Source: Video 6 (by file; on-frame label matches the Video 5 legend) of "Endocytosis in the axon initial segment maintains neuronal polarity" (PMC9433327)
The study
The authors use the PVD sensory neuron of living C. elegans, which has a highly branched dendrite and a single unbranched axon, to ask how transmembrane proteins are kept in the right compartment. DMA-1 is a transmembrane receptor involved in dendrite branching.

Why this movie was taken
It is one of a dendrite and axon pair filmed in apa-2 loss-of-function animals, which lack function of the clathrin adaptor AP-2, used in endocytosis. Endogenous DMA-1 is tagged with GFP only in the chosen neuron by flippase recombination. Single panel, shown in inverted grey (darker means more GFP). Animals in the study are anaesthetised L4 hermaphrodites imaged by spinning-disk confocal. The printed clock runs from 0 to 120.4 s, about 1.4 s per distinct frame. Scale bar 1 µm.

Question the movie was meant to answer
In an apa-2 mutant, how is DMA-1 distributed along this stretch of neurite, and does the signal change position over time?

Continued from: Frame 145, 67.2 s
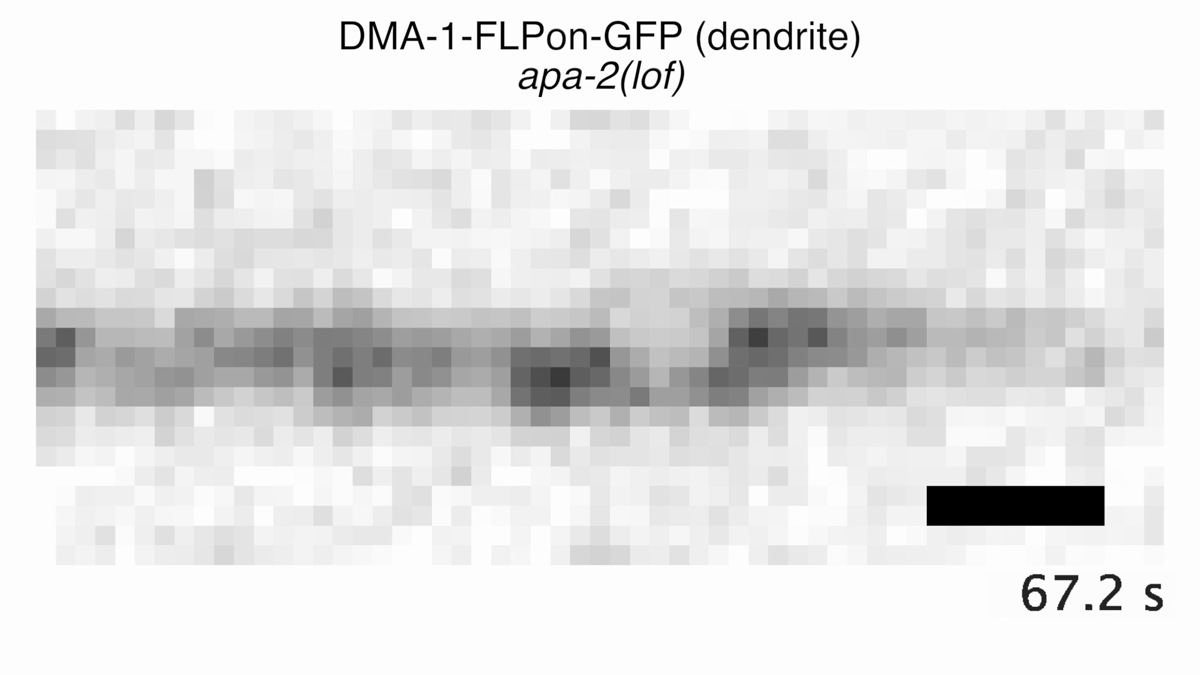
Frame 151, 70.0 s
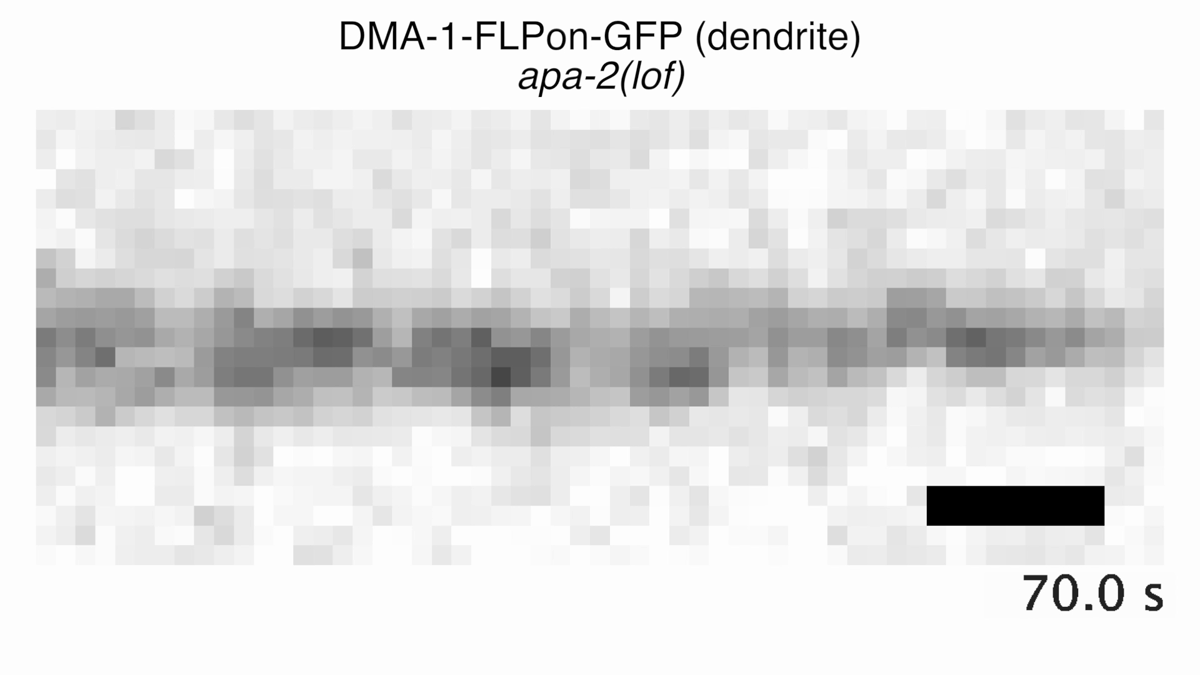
DMA-1 partly refills the stretch beyond the bend, so that depletion was reversible within seconds. About 80 to 90% of the way along, receptor is sparse at 67.2 s and still sparse at 68.6 s, then rises to near the average of the whole neurite by 70.0 s, with one compact dense patch, while the broad zone at the bend shrinks to a small cluster. Some receptor may have diffused outward from that zone, but a gap of about 1 µm is far for 1.4 s at the assumed rate, so noise, a focus change or a vesicle could contribute. A permanently thin process cannot be the whole cause, though the very tip remains pale.

The cluster I considered possible at 46% does not continue toward the far end: it weakens and sits near 43% at 68.6 s, then a denser patch lies near 41% at 70.0 s. That argues against a vesicle running outward. The cluster past mid-stretch shifts the same way by about 0.4 µm. The bend moves only about 0.1 µm in this time, so the continuing slide accounts for a small part of these shifts and local reshuffling for the rest.

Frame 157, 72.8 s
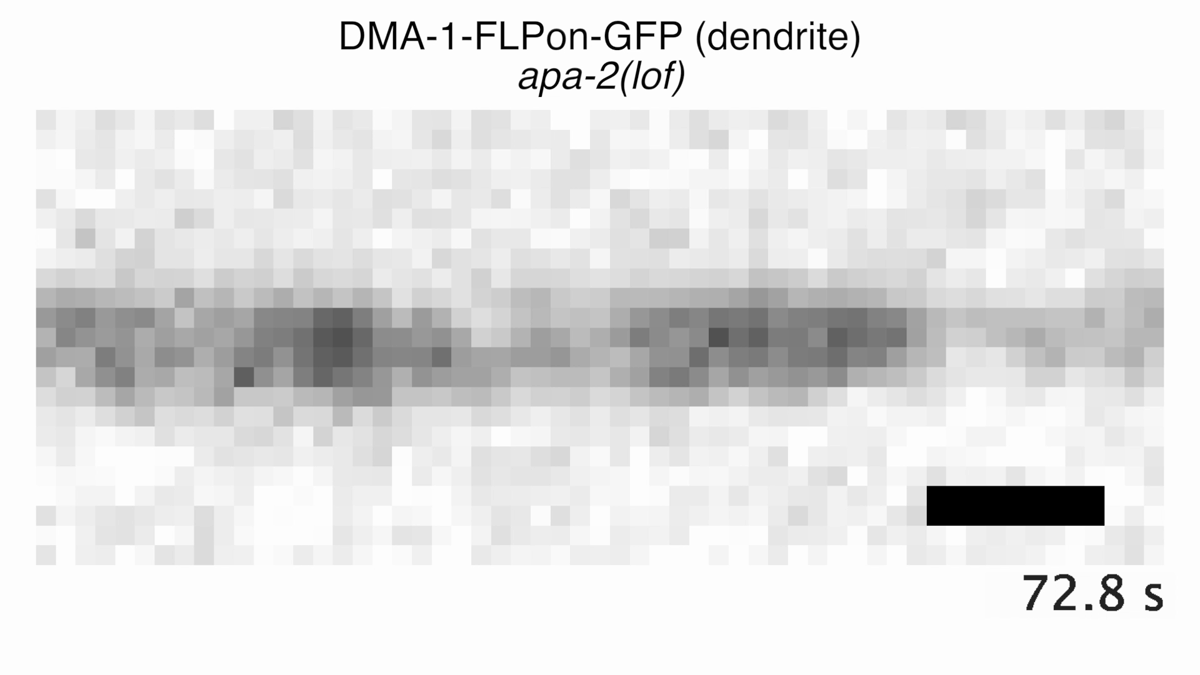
DMA-1 again leaves the end it had just refilled, so occupancy there goes both ways within seconds. Receptor 80 to 90% of the way along is near average at 70.0 s, patchier at 71.4 s and sparse by 72.8 s, when a dense zone about 1.5 µm long, from 53 to 77% along, spans the bend and the stretch just beyond it. Some receptor may have moved inward, but diffusion alone should not leave so abrupt an edge, so slight defocus of the end, a thinner segment or noise probably adds to the contrast.

The clusters near 41% and 57% hold position until 71.4 s; a slide of 0.06 µm/s would move them by less than 0.1 µm in that time, so this does not argue against movement of the process. By 72.8 s the first has faded and the second has merged into the broad zone, fitting reversible local gathering.

Toward the other end, the strongest peak shifts from about 12% to 27% between 71.4 and 72.8 s. A vesicle at 0.7 µm/s could do this, but receptor was already concentrated near 27% at 67.2 and 70.0 s, so local redistribution and noise suffice.

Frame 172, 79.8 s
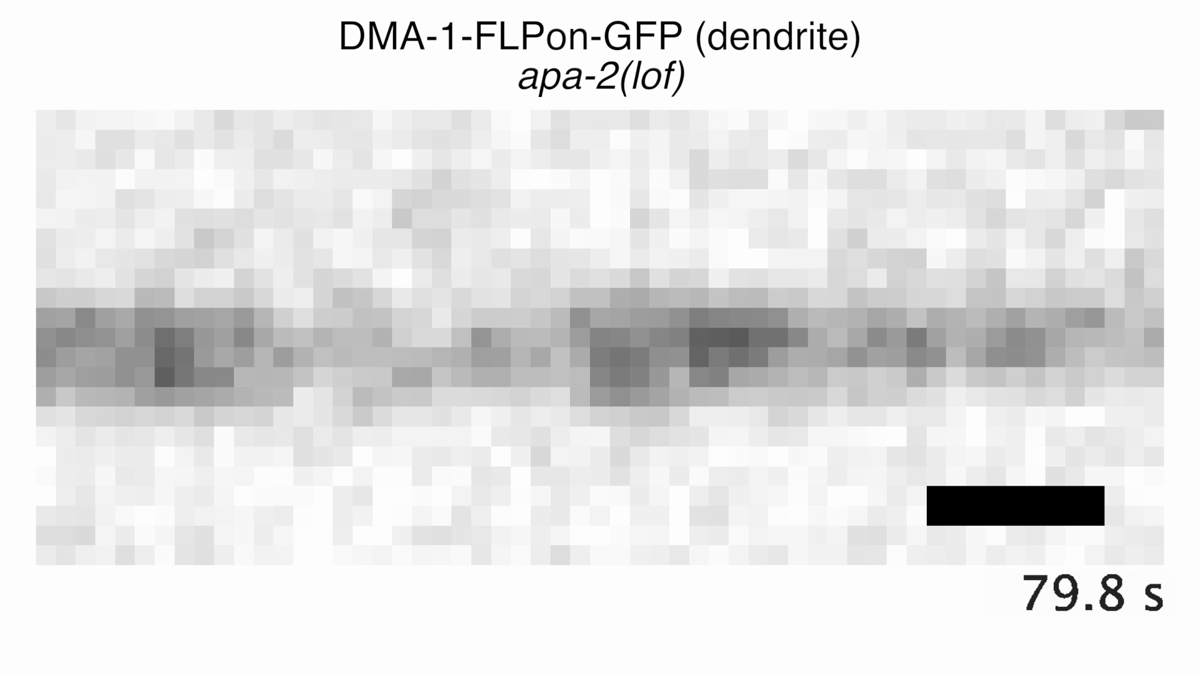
DMA-1 stays spread along the neurite, but the pool at and just beyond the bend holds together longer than free diffusion alone would readily explain. The dense zone, about 1.5 µm long, persists from 72.8 to 77.0 s, breaks into separate clusters by 78.4 s and partly regathers at 48 to 67% by 79.8 s. Its abrupt outer edge lasts through 75.6 s and creeps outward by about 0.3 µm. Because the process meanwhile slides the other way, receptor gained about half a micrometre along the neurite, ending some 1.6 µm beyond the bend, before it reappears in the pale end. I gave noise too much weight for that edge: brief trapping, a thinner segment, a restriction to diffusion or slight defocus is more likely.

The peak I considered a possible vesicle does not continue toward mid-stretch. It moves back from 27% to about 23%, broadens, then lies near 20% and finally 11%. Roughly a third of that is the slide of the whole process, which carries the bend from about 60 to 55%, and the rest fits local redistribution. Between these regions, a cluster at 30 to 42% appears at 78.4 s and is nearly gone 1.4 s later, so noise or movement in focus probably contributes.

Total signal dips to about three quarters of its early level by 78.4 to 79.8 s. Bleaching, defocus and the arrival of the sparser far segment in view can all contribute, so this need not be receptor clearance.

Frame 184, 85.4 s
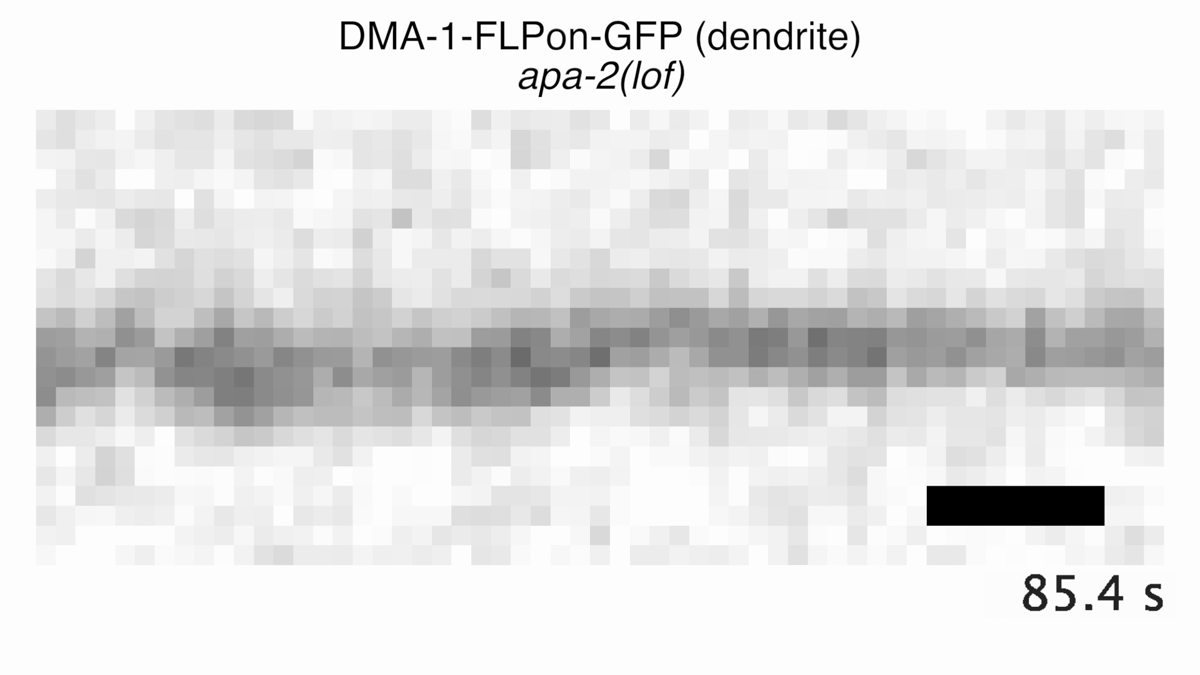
DMA-1 refills the stretch it had been sparse in, and by 85.4 s lies more evenly along the neurite, as a mobile pool would. The pale zone at about 25 to 45% gains a cluster at 32 to 40% by 81.2 s and is nearly continuous with the dense first fifth by 84.0 s. At the assumed diffusion rate, receptor could spread in from both sides over these few seconds without a carrier.

The pool that had lain at the bend moves its centre from roughly 58 to 70% between 79.8 and 82.6 s, about 0.8 µm, while the process slides the other way. It therefore travels about 1 µm along the neurite, the clearest real redistribution so far, but then stays near 67 to 70%, so this is not a sustained run. While it sits there, density again drops off near 80% along, about 1.7 µm beyond the bend and close to where the earlier edge stopped in the neurite itself. That recurrence modestly favours a thinner segment or a leaky local restriction over chance, though the end beyond was well filled at 81.2 s.

Total signal recovers from about 75 to 87% of its early level by 85.4 s, so much of the preceding dip was reversible, as a focus change or a shift of the process would be.

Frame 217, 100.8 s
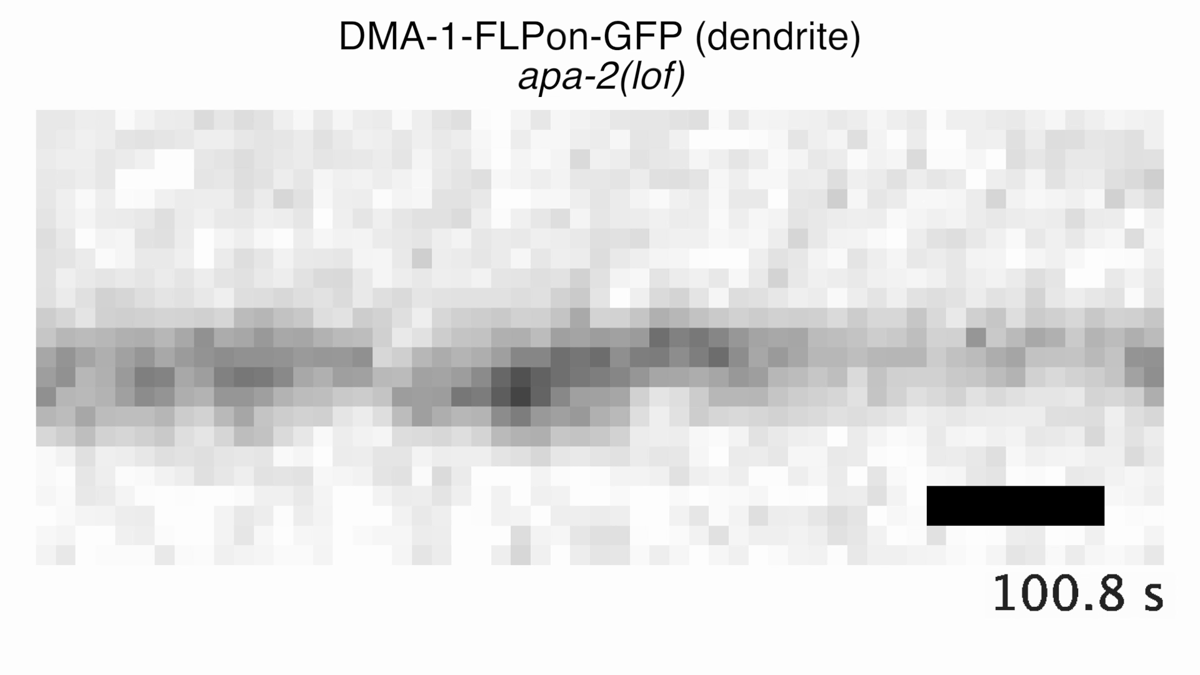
DMA-1 concentrates first beyond the bend and then at it, while still forming a nearly continuous band, so the pool stays mobile but favours certain sites. The process finishes its slide: its bend settles near 47% along by about 90 s, roughly 2 µm from where it lay at 46 to 50 s, and then holds still. A broad receptor zone gathers by 89.6 s, and its peak wanders from about 57 to 55 to 64% along by 95.2 s. That back-and-forth fits local redistribution better than a directed carrier.

By 98.0 s receptor has also gathered near 43%, and this spot remains within about 0.1 µm at 100.8 s, when it is the densest in the stretch. It lies at the start of the bend, where receptor also gathered between 50 and 80 s, so a local swelling, reversible trap or the oblique course of the process looks likelier than chance. The gatherings seen near 40% early in the movie were on a different part of the neurite, about 2 µm short of the bend. A vesicle pausing here is also possible.

At 95.2 s the dense zone runs past 80% without a sharp drop, so any restriction beyond the bend is leaky. The end beyond about 70% then thins by 98.0 s, as it has before, and total signal stays near 80% of its early level.

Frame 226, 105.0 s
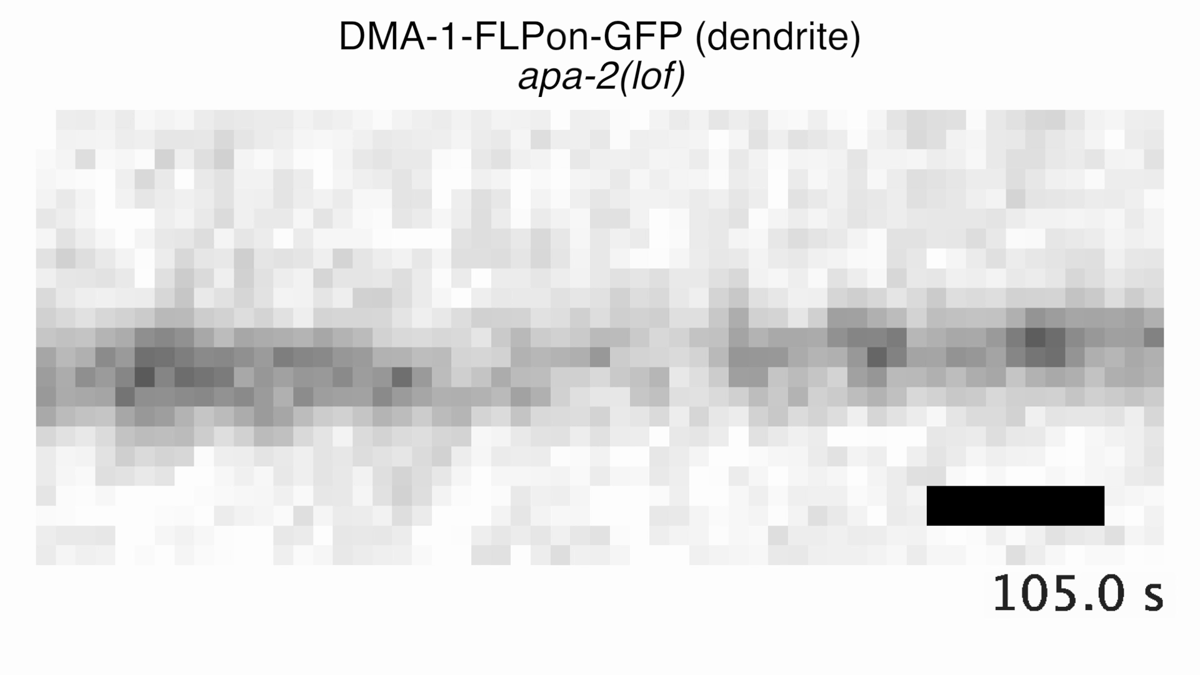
DMA-1 leaves the bend, where it had gathered, and the middle of the stretch becomes its sparsest part, so retention there is reversible. The spot near 43% along still holds position at 102.2 s, about 4 s after it was first noted, then weakens by 103.6 s and is lost by 105.0 s. A permanent swelling should have stayed dense, so I now favour temporary trapping, or a vesicle that paused and left. Diffusion could flatten such an excess in a few seconds, but not leave the roughly 1 µm between 46 and 61% paler than both flanks. Slight defocus or small-number noise probably adds to that.

Receptor meanwhile fills the end that had thinned, with a dense cluster near 89% by 105.0 s. Another concentration shifts from about 73 to 68% and back to 74%, which argues against a directed carrier. The first fifth stays well filled. After the slide this is the part of the neurite about 2 µm short of the bend that was repeatedly dense in the first 43 s, when it lay near 38%, so it is a favoured but leaky site that moved with the process. Total signal fluctuates but shows no further steady decline.

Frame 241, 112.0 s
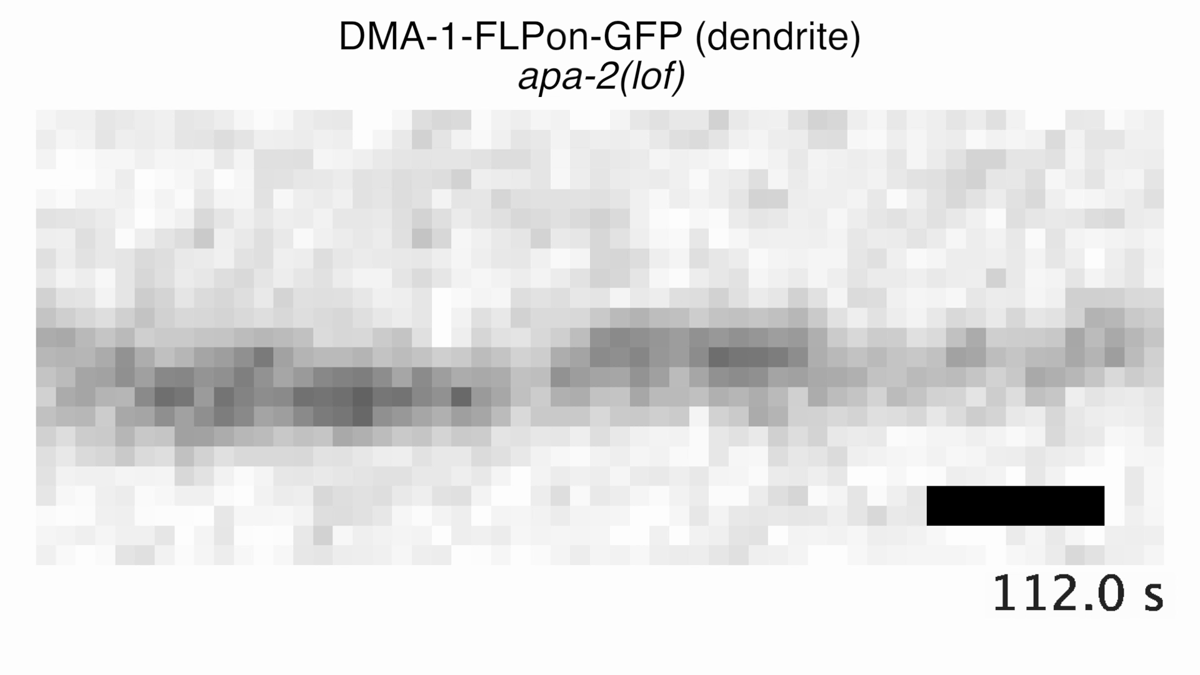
DMA-1 refills the depleted middle of the neurite, so that gap was transient, and the pool stays mobile. A cluster appears near 46% along by 106.4 s, and the rest is patchily filled by 107.8 s. By 112.0 s, receptor is dense from about 46 to 69%.

Between these times the densest receptor short of mid-stretch shifts back toward the first fifth, from about 46% to 36% by 109.2 s and near 30% by 112.0 s. That is roughly 1 µm in 5.6 s, all one way, the nearest thing yet to a sustained run. The bend holds still throughout, so this is movement along the neurite and not of it. However, the patch broadens, and a separate spot remains near 47% until 110.6 s. Diffusion at the assumed rate covers a similar distance, so a single carrier is not needed, though a slow one cannot be excluded.

The first fifth stays loaded until 109.2 s, then thins as its neighbour fills, consistent with leaky retention. A spot near 88% barely moves for 5.6 s, despite varying strength, before fading, suggesting brief trapping there too. No further overall loss is evident.

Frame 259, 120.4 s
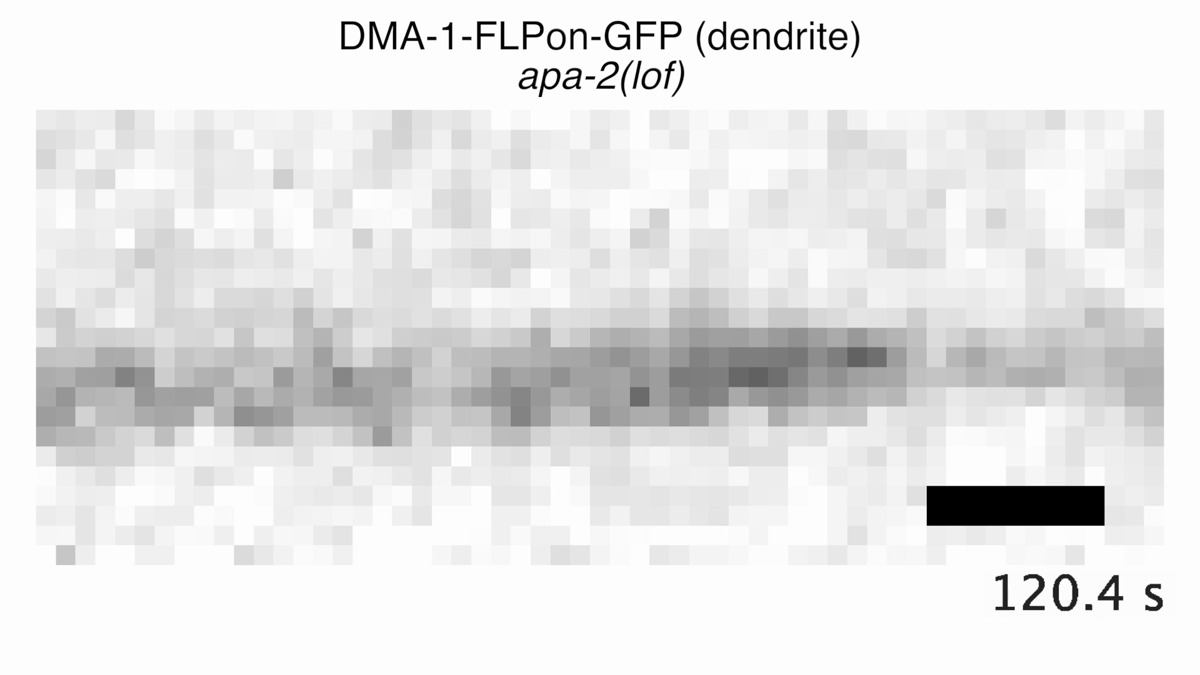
DMA-1 ends the movie still spread along the neurite, with one favoured site beyond the bend. A dense patch near 65% along recurs from 112.0 to 120.4 s; it weakens at 116.2 s, when the band is most even, then regathers there. Leaky trapping or a slight swelling is likelier than chance. Density falls off sharply near 72% at 113.4 and 119.0 s but not at 117.6 s, so any barrier beyond is leaky. That edge again lies about 1.6 µm beyond the bend, as it did near 75 and 83 s, so it marks one place on the neurite: a segment that is thinner, out of focus or harder for receptor to enter.

The possible slow run toward the first fifth is not clearly continued. Receptor peaks near 17% at 113.4 s, but some was already there at 112.0 s, and it then spreads out. A carrier leaving past that end cannot be excluded.

By the end, total signal is about a quarter below its level in the first 43 s, and about 15% below it in the part of the neurite that stayed in view throughout. Bleaching and focus could explain that, so it is not evidence of clearance, and there is no clear net transport. A mobile surface pool, expected when AP-2 retrieval is impaired, remains the best reading, though this movie has no surface-specific label to prove it.

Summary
PVD neurons deliver DMA-1 to the plasma membrane and normally recover some by endocytosis. Loss of apa-2 should weaken one recovery route, although partial AP-2 function remains (PMC3591783), and favour a surface pool; this movie does not measure uptake. DMA-1 occupies the 6 µm stretch as a nearly continuous, uneven band from 0.0 to 120.4 s. Individual patches rearrange between observations: in the first 43 s the deviations from the average pattern keep only about a seventh of their correlation after 1.4 s. Lateral diffusion, with photon noise, probably explains most of this. A steadier pattern lies underneath.

The process itself moves. Its bend stays near 69% along until 43 s, shifts to about 82% by 46 s, then slides back about 2 µm by 90 s (0.05 to 0.06 µm/s) and stops. Dense sites slide with it, so drift in that period is mostly movement of the tissue, not transport. Total signal falls by about a quarter, but only about 15% in the part always in view, which bleaching and focus could explain.

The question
In this apa-2 mutant, DMA-1 is diffuse along the whole stretch, and its local density changes back and forth without clear net transport. The best candidate run along the neurite, about 1 µm between 106.4 and 112.0 s while the bend holds still, broadens and is not clearly continued. In the companion apa-2 recording at the same frame rate, DMA-1 forms separate puncta, and one crosses about 5 µm in some 12 s; nothing like that appears here. That companion is printed axon but fits the dendrite legend, and this one fits the axon legend, so the printed labels are probably swapped and this is probably axon. In the wild-type axon initial segment, the study's own recording shows mostly stationary DMA-1 puncta, so a diffuse pool is a real difference, consistent with lost endocytic clustering. The movie cannot separate surface from internal receptor, and vesicles faster than the sampling could be missed.

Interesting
1. Receptor returns to sites fixed on the neurite: about 2 µm short of the bend (near 38% along before 43 s, 22 to 27% at about 68 to 76 s, 10 to 15% at 105 to 110 s) and at the bend (about 50 to 80 s and 98 to 102 s). Small swellings, reversible trapping, or the oblique course of the process at the bend could cause this. Moderate confidence in the recurrence, low in the cause. Test: co-image a membrane marker.

2. Receptor density drops sharply about 1.6 µm beyond the bend at 75.6, 82.6, 113.4 and 119.0 s, but not at 95.2 or 117.6 s, and the segment beyond is sparser on average. It could be thinner, out of focus, or behind a leaky diffusion restriction. Low to moderate confidence. Test: photobleach either side and compare recovery, with z-stacks and a membrane marker.

3. A patch drifts about 1 µm from 106.4 to 112.0 s while the process is still. A slow carrier would imply that some DMA-1 still travels in vesicles here; diffusion is equally plausible. Low confidence. Test: faster imaging with an endosome marker and a surface-specific label.

